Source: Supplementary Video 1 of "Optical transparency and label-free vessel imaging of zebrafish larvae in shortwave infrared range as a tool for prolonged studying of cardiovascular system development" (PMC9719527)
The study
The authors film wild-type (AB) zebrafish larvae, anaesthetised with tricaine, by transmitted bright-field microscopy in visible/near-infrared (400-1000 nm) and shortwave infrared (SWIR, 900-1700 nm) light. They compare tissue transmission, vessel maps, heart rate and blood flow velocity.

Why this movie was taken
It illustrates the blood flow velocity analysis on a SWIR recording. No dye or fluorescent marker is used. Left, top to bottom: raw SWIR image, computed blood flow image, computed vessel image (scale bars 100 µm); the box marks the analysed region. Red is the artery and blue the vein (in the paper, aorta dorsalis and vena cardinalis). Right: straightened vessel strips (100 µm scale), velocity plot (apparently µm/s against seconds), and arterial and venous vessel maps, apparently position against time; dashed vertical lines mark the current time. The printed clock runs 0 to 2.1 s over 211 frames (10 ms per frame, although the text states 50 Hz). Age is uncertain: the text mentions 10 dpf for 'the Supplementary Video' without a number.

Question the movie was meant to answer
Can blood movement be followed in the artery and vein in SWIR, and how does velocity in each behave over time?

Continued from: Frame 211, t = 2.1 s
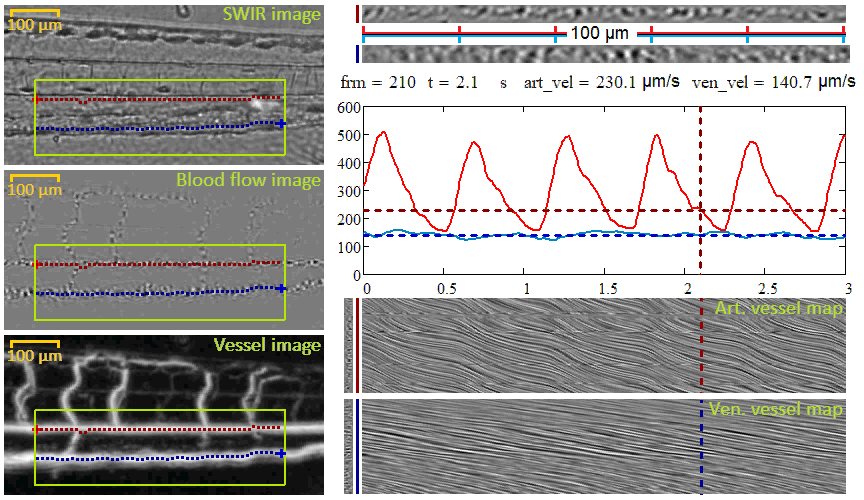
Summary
The heart drives blood tailward through the dorsal aorta; part passes through intersegmental vessels, and the cardinal vein returns blood toward the heart. Moving blood cells, probably mainly erythrocytes, give the unlabelled contrast. Over 2.1 s the aorta carried four systolic crests, near 0.13, 0.69, 1.27 and 1.83 s, at about 475–510 µm/s. Upstrokes recurred every 0.57–0.58 s, roughly 104 beats per minute. Each fully recorded upstroke lasted about 0.15–0.19 s, probably ventricular ejection, and was followed by a longer, uneven run-down. Three completed troughs, near 0.51, 1.08 and 1.66 s, bottomed at 154–165 µm/s, so aortic blood never stopped; elastic recoil of the bulbus and arterial walls probably sustained it. The recording ended in the fourth diastole, at 230 µm/s. Arterial intersegmental vessels carried blood up and venous ones brought it down, both still pulsing. Venous trunk blood stayed between 122 and 158 µm/s. The beat therefore crosses at least some small vessels; merging of out-of-step inflows, return from the tail bed and compliance of the vein probably smooth it there.

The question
Yes, for one stretch of each vessel in one larva. Blood-cell speckle forms continuous tracks in both vessel maps: wavy in the aorta, nearly straight in the vein. The aorta is strongly pulsatile, about threefold from trough to crest; the vein varies by only about 30%. It dips once near each aortic crest, but at uneven intervals (0.54–0.70 s), and a rhythm at the heart rate accounts for only about a third of its variation. Frames near 0.13, 0.33 and 0.50 s show one run-down, 1.15 s a new upstroke, and 1.65 s a trough where arterial and venous speeds nearly meet (165 and 146 µm/s). The dotted trails advance equally in both vessels, so they mark analysed paths, not cell travel. Following the speckle directly from frame to frame in the straightened strips gives the same arterial waveform and similar venous undulations, at speeds about 5–10% lower than printed. Accuracy is still only partly answered, because both estimates come from the same images.

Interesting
1. Aortic run-down repeatedly slackens: about 80–100 ms after the crest in beats two to four, and again at about 0.21–0.26 s in beats one, two and four. Bulbus recoil or wave reflection could cause this. The late pause of beat one and both pauses of beat four appear along the whole stretch, so I am fairly sure of those; the others are patchy and may be tracking error. Filming the heart and outflow valve with two aortic sites would give timing and wave direction.

2. Trunk venous speed undulates with weak ties to the beat (troughs near 0.07, 0.64, 1.18 and 1.88 s). It could reflect atrial back-pressure, uneven tributary inflow or, less likely now, tracking error; confidence in any cause is low. Longer recordings with simultaneous atrial imaging, coherence analysis and reversible slowing of the heart would separate these.

3. The main intersegmental vessels alternate in function. Counted in the direction of aortic flow, the first, third and fifth carry blood away from the aorta, and the second and fourth carry it down; the second continues clearly past the aorta to the vein. From the third, blood runs both ways along the dorsal vessel, toward the venous branches on either side. Other work reports a regular, roughly equal mix of arterial and venous vessels (PMC6737902). I am confident of the flow directions, less so of each junction, since left and right vessels overlap in projection. Confocal imaging of arterial and venous endothelial reporters would test it.

